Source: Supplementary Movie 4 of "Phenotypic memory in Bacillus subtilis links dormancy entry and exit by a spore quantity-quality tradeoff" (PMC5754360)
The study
The authors follow single bacteria on agarose pads through starvation, when B. subtilis can form dormant spores, and then through re-feeding, to ask whether a cell's history is related to how its spore later responds to nutrients.

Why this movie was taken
It tests alanine dehydrogenase (Ald), an enzyme that converts alanine to pyruvate. An ald knockout strain and a wild-type strain were grown separately, mixed 1:1 and filmed together. Single panel: bright field with red overlay. Red is most likely mCherry from a promoter active during vegetative growth, carried by the knockout and not by the wild type; this is inferred from the strain descriptions, not stated in the caption. Cells were put on starvation medium; L-alanine was added on top of the pad after about 90 h by the standard protocol, but its exact place on the printed clock is not given. Standard interval 20 min; printed clock 03:20 to 127:40 h; 36.5 °C. Scale bar 10 µm.

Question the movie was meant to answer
How do cells with and without Ald behave during starvation and after L-alanine is added, and do the two strains differ at any stage?

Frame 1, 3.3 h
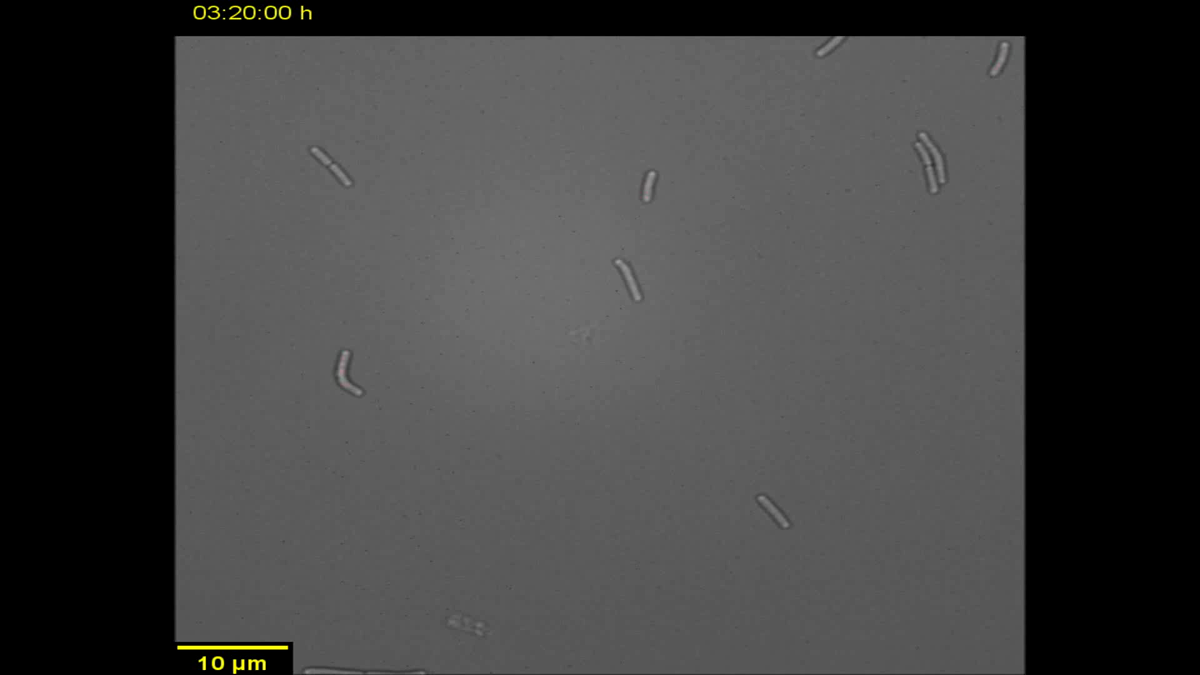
Isolated Bacillus subtilis rods from two strains share one starvation pad here, and they are still vegetative. Most are smooth, evenly refractile cells about 3-4 µm long. Several are joined end to end across a mid-cell constriction or septum, so growth and symmetric division were recent or are still under way. No cell holds a bright, refractile spore. A grainy, collapsed remnant in the lower part of the field is probably a lysed cell.

From other work, sustained starvation activates Spo0A. The cell then divides near one pole, and the larger mother cell engulfs the forespore, coats it, and finally lyses to release a dormant spore. L-alanine can later revive that spore through the GerA receptor, followed by core rehydration and outgrowth. Ald acts separately, deaminating alanine to pyruvate and yielding ammonium and NADH, so it could supply carbon and energy to sporulating cells, or to spores if the enzyme is packaged in them. The mixture tests whether losing it alters growth, sporulation or revival under identical conditions.

mCherry, the presumed knockout marker, is barely detectable, most clearly in the bent cell and faintly in one or two short rods. Reporter output is therefore low, and unmarked cells cannot yet be confidently called wild type.

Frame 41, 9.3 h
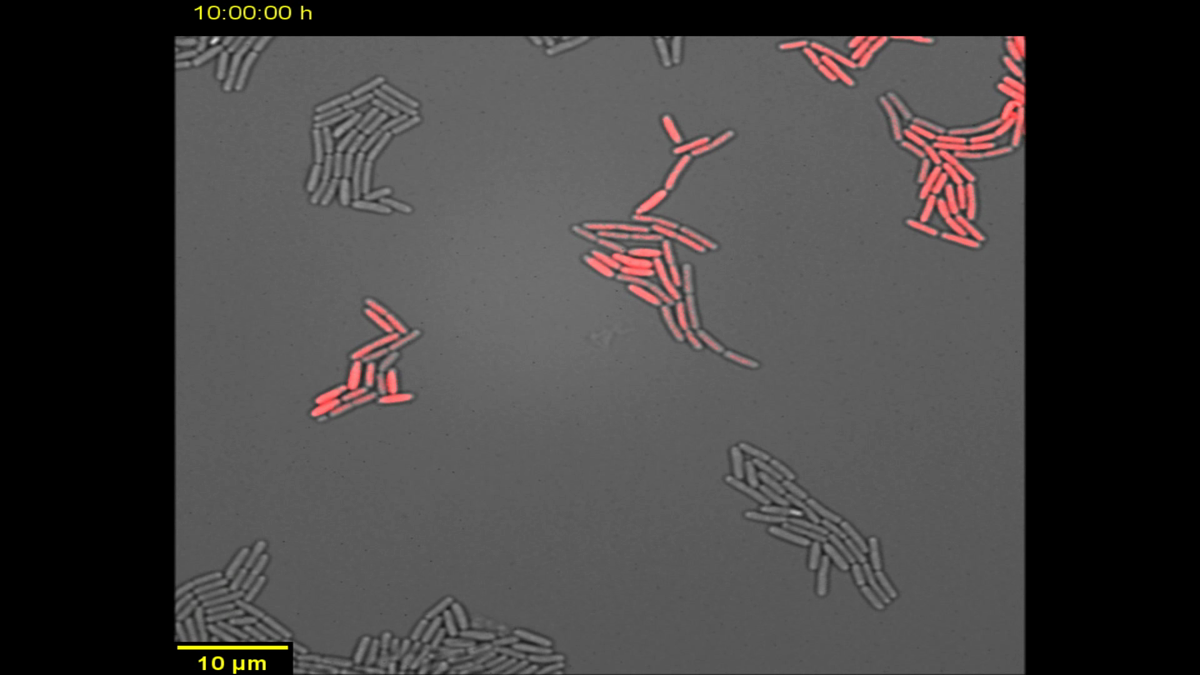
Both strains are mainly growing vegetatively: by 10:00 on the printed clock, single rods or small groups have become microcolonies. The pad evidently still holds usable nutrients, so starvation has not yet taken hold for most cells. The lower-right unmarked founder has produced roughly 25 to 30 cells, a doubling time of about 80 to 90 min. The bent marked founder's family is smaller, but other marked families have multiplied strongly, so losing Ald causes no obvious general growth defect here. The central marked group joins the chains of two separate founders, and the upper-right group joins several, so each mixes lineages.

mCherry rose in all marked founders by 04:40, separating presumed knockouts from wild type. The shared timing suggests promoter induction, perhaps with oxygen-dependent mCherry maturation. Output then diverged among siblings: cells at one end of the central chain dimmed while elongating, then partly recovered, probably through dilution and fluctuating promoter activity.

One wild-type cell in the lower-right colony gains a bright body at 10:00, inside its outline at one end. It is probably the first refractile forespore, meaning that this cell committed while its siblings kept growing, though one appearance is weak evidence. No knockout cell shows one yet.

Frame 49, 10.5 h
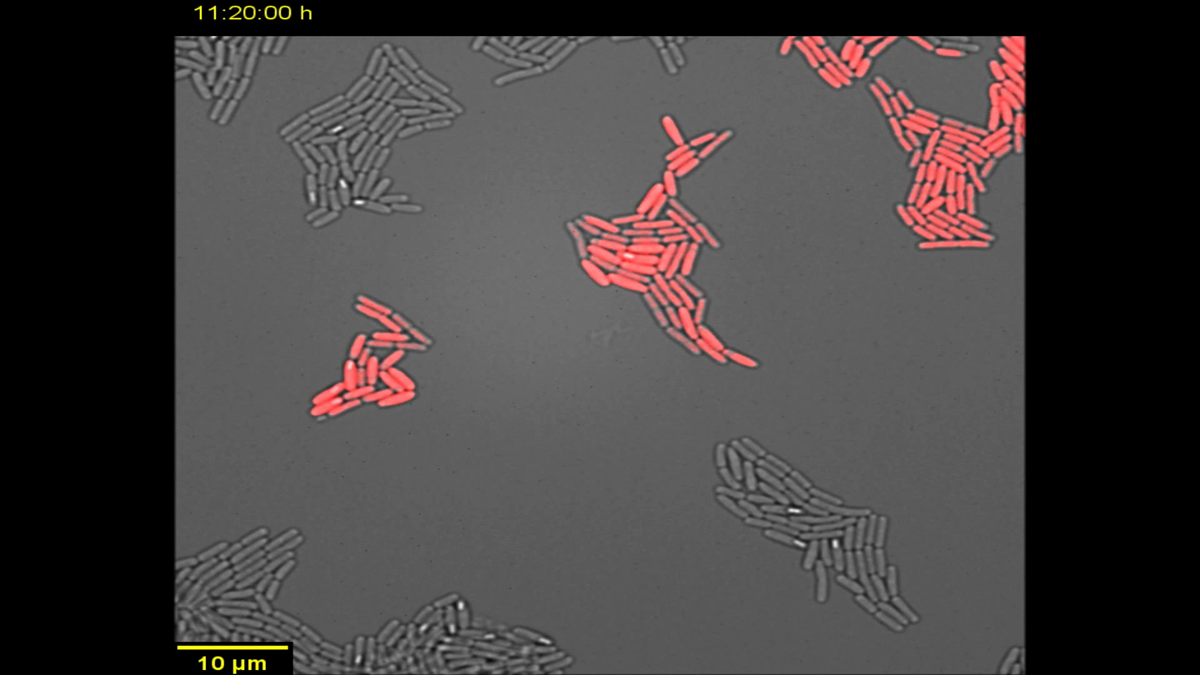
Both strains are still growing, but a few cells in each have begun to mature forespores. Wild-type colonies and the upper-right knockout family have expanded by roughly half in 80 min, and many cells there are now short. Division is therefore keeping pace with or outrunning elongation, as often happens when nutrients begin to run down, though this is only a guess here.

The forespore seen in the lower-right wild-type colony stays bright at the end of the same cell, and each of the two well-isolated wild-type colonies holds three or four by 11:20. In the knockout, one appears near the middle of the central group by 10:40 and the left family has one or two by 11:20. These bodies sit inside cells, persist and gain dark rims, as forespores do when coat and cortex assembly and core dehydration raise their refractility. Early commitment therefore does not depend on Ald.

Knockout cells now carry more mCherry, especially where growth is slow. The outermost cell of the central group's tail was dim at 10:00, then brightened by 10:40 and again by 11:20 while barely lengthening or moving. Continued synthesis with less dilution fits this, but stronger promoter activity is probably needed for so quick a rise.

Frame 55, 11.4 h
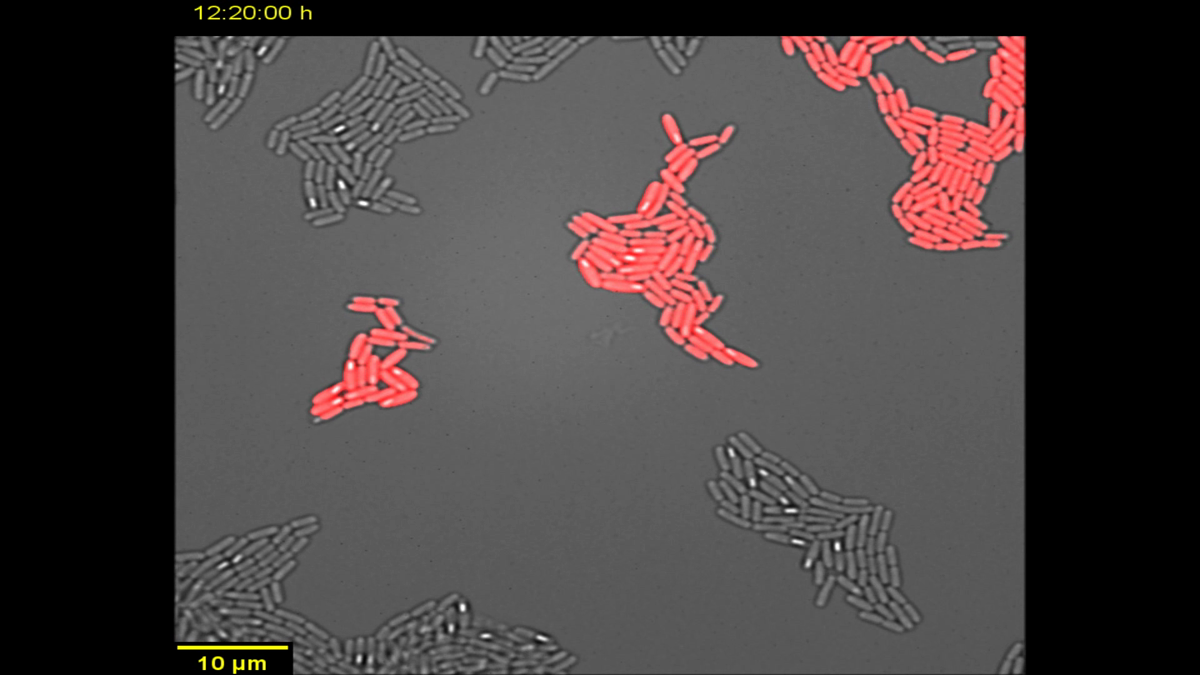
Sporulation is spreading through both strains while relatives finish a last round of growth and division. Clearly refractile forespores rise from about ten to about 35 in the five best-seen groups within this hour, roughly 17 each in wild type and knockout. In the knockout, cells with open space beside them show them well: the outermost tail cell of the central group and its topmost cell, both stalled and rich in mCherry, each gain a faint bright body near one end by 12:20. These two descend from different founders, so the early fate is not confined to one lineage. From other work, refractility comes hours after polar division, so these cells probably committed while siblings were still growing.

Elsewhere growth is slowing: wild-type colonies expand by only about 15%, against about half in the previous 80 min, and edge cells divide into shorter cells. Dim knockout cells catch up in mCherry, consistent with continued synthesis and less dilution. Loss of Ald does not block forespore maturation to this stage. The upper-right knockout family has at most one clear forespore, whereas the left family is ahead of either wild-type colony, so timing differs more between groups than between strains.

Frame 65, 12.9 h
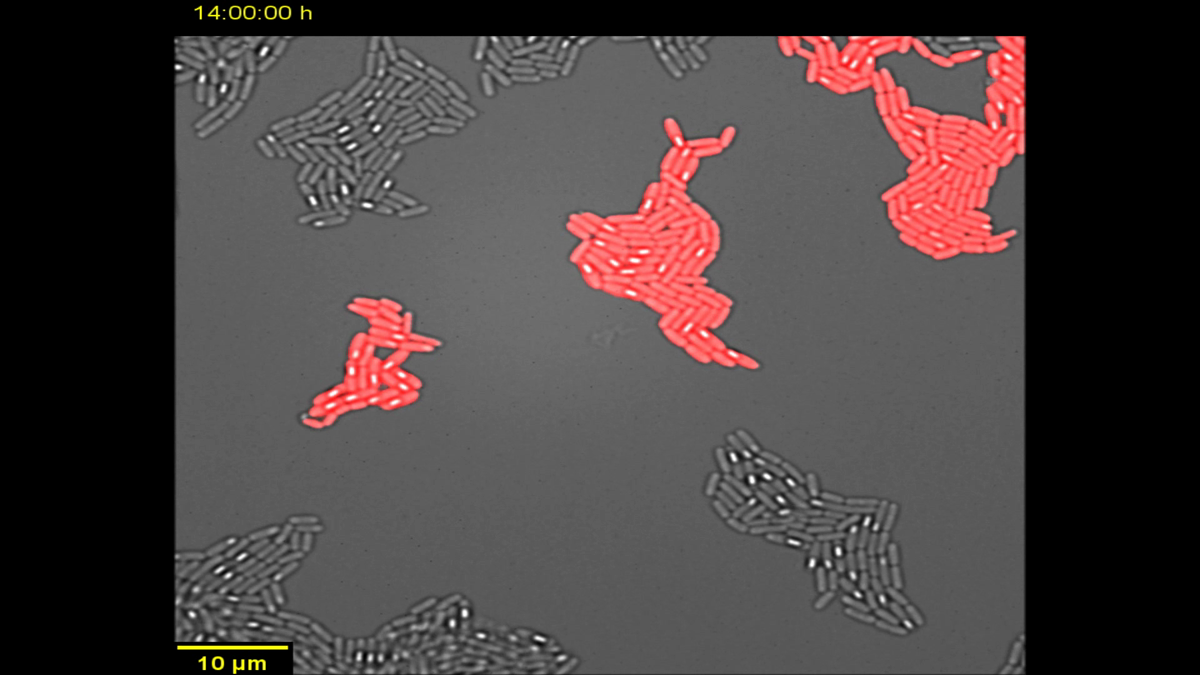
Sporulation is spreading through both strains, as forespores in more and more cells become refractile inside intact mother cells. In the knockout, the topmost cell of the central family shows the course: its faint body at 12:40 is bright by 13:20 and then holds its place near one pole. The stalled tail cell keeps its forespore too, and two neighbours beside it brighten in parallel. Coat and cortex assembly with core dehydration would explain these lasting gains.

The upper-right knockout family, which lacked clear forespores at 12:20, shows several by 13:20 and more by 14:00. It was therefore late rather than blocked, and so far timing varies among knockout families, with no clear lag attributable to losing Ald.

Most cells still lack a bright forespore, and some keep elongating modestly, closing gaps in the central family. Staggered commitment within families probably explains this mixture. mCherry remains high in mother cells, and no spore has clearly been released.

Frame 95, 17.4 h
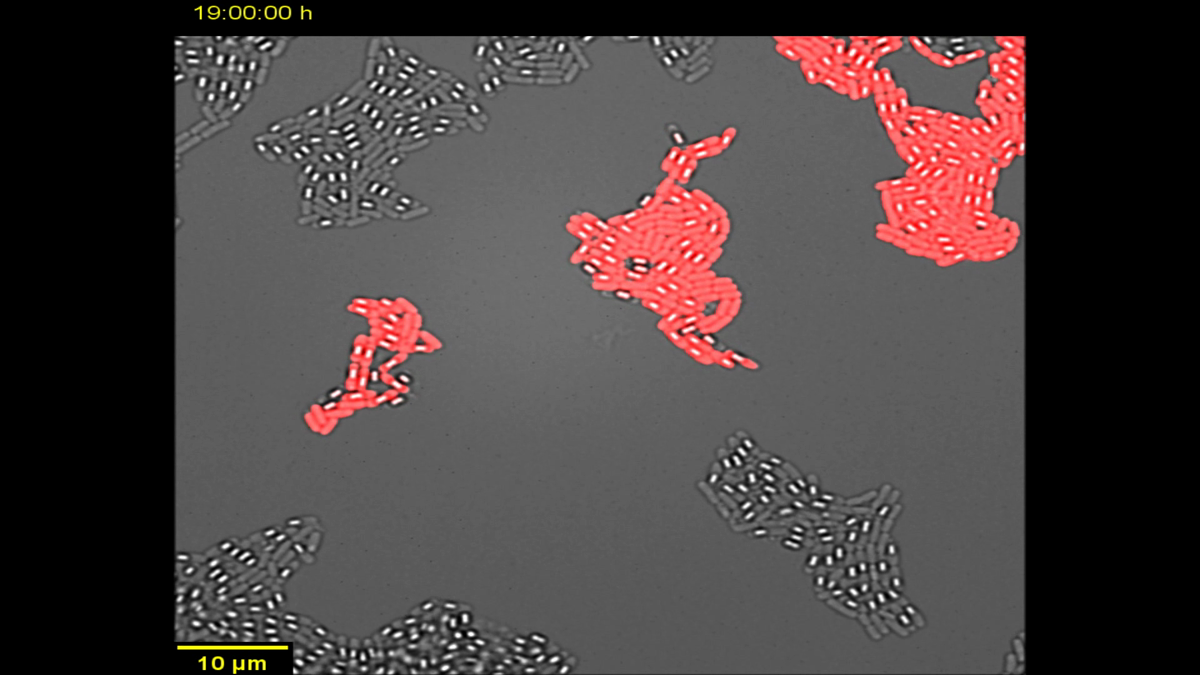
Sporulation has spread to a similar extent in both strains, and some knockout mother cells have begun to lyse. Refractile forespores roughly double or more in both strains between 14:00 and 17:40, then hardly increase to 19:00, so a first wave has matured in parallel with and without Ald.

In the central knockout group, a cell near the middle loses its mCherry between about 14:40 and 16:40, leaving a refractile spore. The topmost cell follows between 18:00 and 19:00, over 4.5 h after its forespore turned bright. Abrupt loss of stable mCherry around a persistent spore fits rupture of the mother-cell envelope better than promoter shutoff. From other work, mother-cell autolysins such as CwlC and CwlH drive this release. The knockout can therefore complete spore formation here, although in other work ald mutants grown alone lose spores to premature germination by uncleared alanine, and co-cultured Ald-positive cells prevent it [PMC11077977], so wild-type neighbours may help.

The stalled tail cell matured its forespore early yet remains mCherry-rich, so release time varies even among early sporulators. Cells without forespores still elongate in places: a chain in the lower central group bows outward around a new gap, perhaps fed by nutrients from lysed neighbours. Wild-type lysis is harder to score without a marker.

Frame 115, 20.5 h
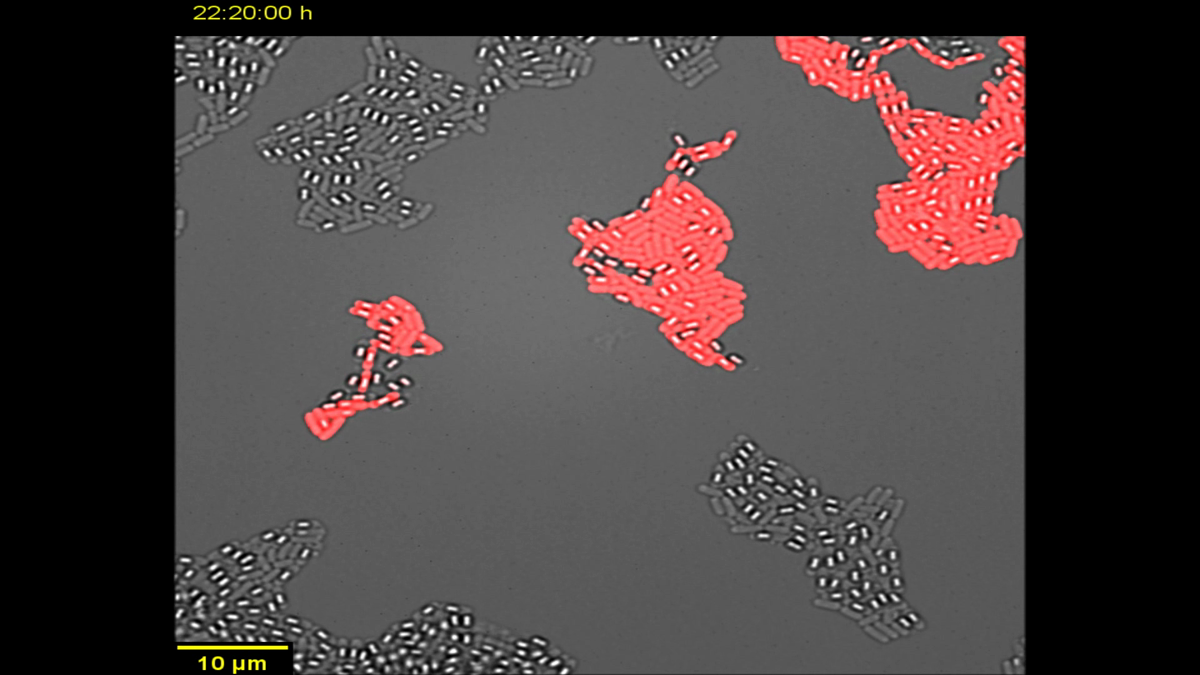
Spore release is now spreading through the knockout, one mother cell at a time. The stalled tail cell of the central family finally ruptures between 19:20 and 20:00, losing its mCherry at once and leaving a refractile spore and a faint ghost of its envelope that soon fades. Its forespore was bright by 12:20, so release took at least 7 h, against about 5 h in the topmost cell. Two side-by-side cells in the family's neck follow between 20:40 and 22:00, while the left family's middle becomes a scatter of free spores. All stay refractile, so they remain dormant.

Cells without forespores are still active: in the lower central family, the bowed chain and its neighbours fill the gap by 22:00 and push the edge outward. Elongation with rearrangement fits this, possibly fed by lysing relatives.

Wild-type spores increasingly stand out with dark rims as the surrounding cell bodies fade, so their mother cells are probably lysing too. Neither strain is blocked, but release rates still cannot be compared fairly without a wild-type marker.

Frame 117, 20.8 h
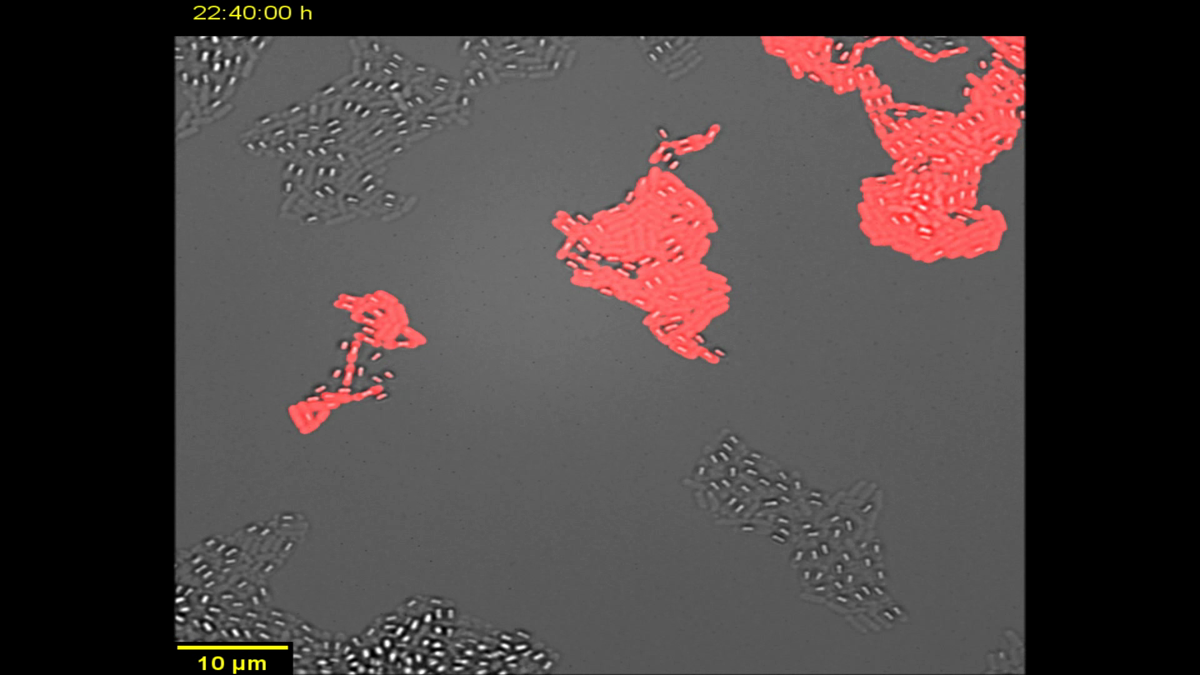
Little has changed in the sporulation programme over these 20 minutes: released spores in both strains remain dormant, and I see no clear new mother-cell lysis. Spores become dimmer and lose their dark rims across most of the field, but free and enclosed spores of both strains do so together, while those at the lower edge stay bright. A shifted, slightly tilted focal plane explains this better than germination, which would strike spores individually. As their cores dim, free knockout spores show an mCherry tint that wild-type spores lack. Some reporter is probably packaged inside them and hidden when the core is very bright, so the tint need not mean renewed expression.

The upper-right knockout family does rearrange. Its lower, densely packed cells overlap around several spores, with local patches of stronger mCherry, while gaps open beside the two spores in its hooked arm and behind an outward-bowing chain at its top. Continued elongation in a crowded sheet probably pushed some cells out of plane, although whatever moved the field may have disturbed the colony. The event is seen in one knockout family, so it cannot be attributed to losing Ald.

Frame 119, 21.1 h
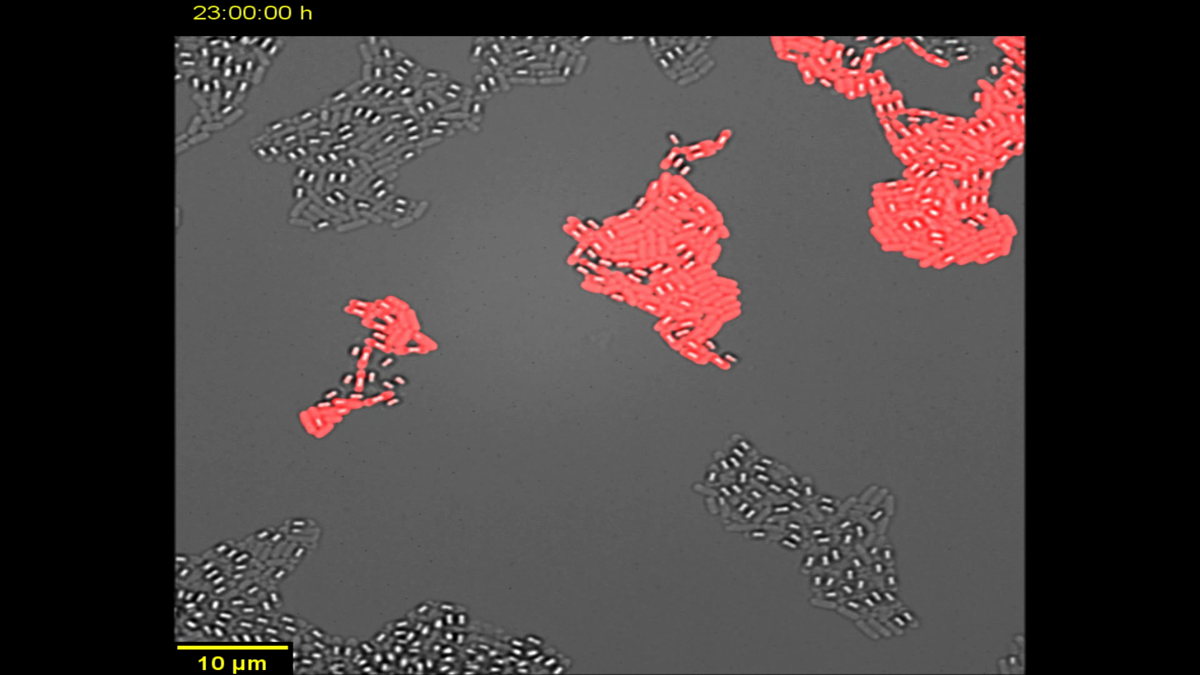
Released spores in both strains are still dormant. Free and enclosed spores regain their bright cores and dark rims together, which a germinating spore would not do within 20 minutes, so their earlier dimming was defocus rather than loss of refractility. The tint on free knockout spores weakens as their cores brighten but does not vanish, and wild-type spores still have none, as expected if packaged mCherry is partly masked by a bright core.

The upper-right knockout family is still rearranging. Its hooked arm swings in toward the neck, largely closing the opening beside the two spores, while small gaps show among the neck's spores. Brighter mCherry around the lower lobe's spores persists in sharper focus, so cells there are probably stacked. Push from cells still elongating could explain both, but relaxation after the disturbance to the field is also possible.

More forespores are visible inside mCherry-rich cells here and in the central family. Most were probably hidden by blur rather than newly matured, and I see no definite new mother-cell lysis in either strain.

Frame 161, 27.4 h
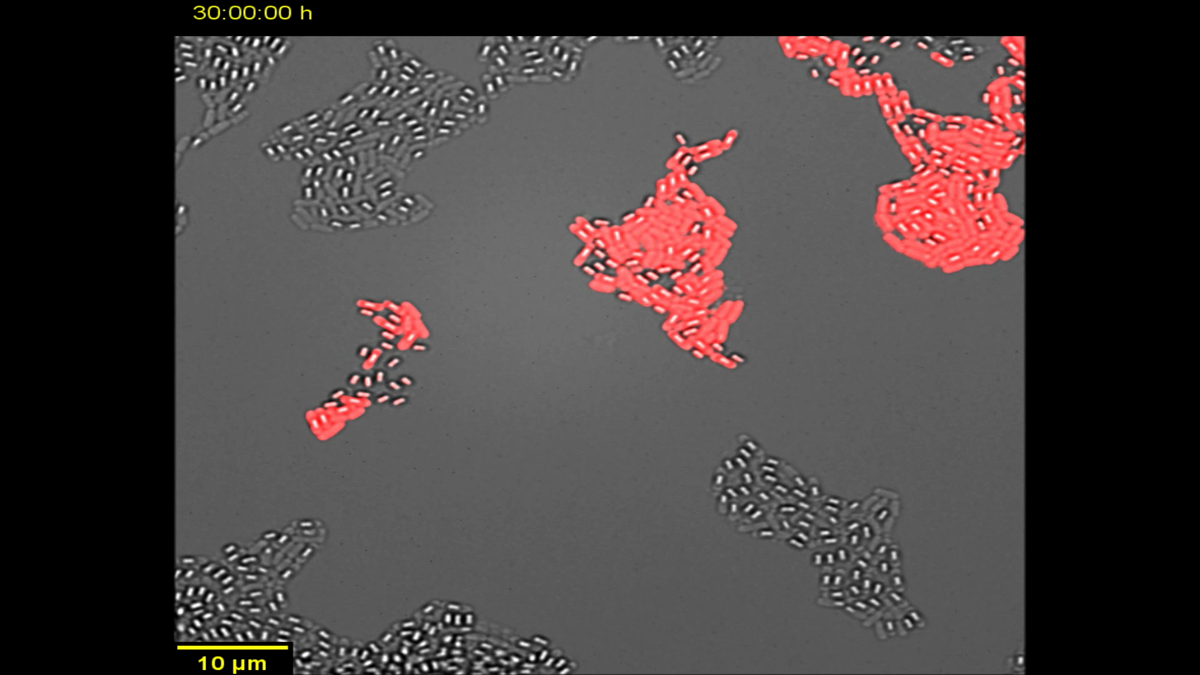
Both strains now add a second, smaller wave of late forespores, while cell loss begins among knockout cells that made none. Between 23:00 and 30:00, both in good focus, refractile forespores rise by about 15 to 20% in the followed wild-type colonies and in the knockout, after hours with almost no increase. In the knockout they appear notably in the central family's upper half and around the rim of the upper-right lobe. These are probably late committers completing cortex assembly and core dehydration, and losing Ald does not prevent it. The lobe's hooked arm closes by about 25:20, after which its outline barely expands.

Release continues: the left family's connecting chain breaks up, and more free spores appear along the upper-right family's arms.

The central family's lower edge, where cells without forespores had been pushing outward, fragments after 27:40. A grainy remnant without an obvious spore remains there, so some of these cells probably lysed without sporulating, perhaps through energy exhaustion and unchecked autolysins.

Wild-type spores stay dormant, their mid-interval dimming being defocus, and their colonies hardly change in extent. Whether Ald affects the lysis of late mother cells remains uncertain.

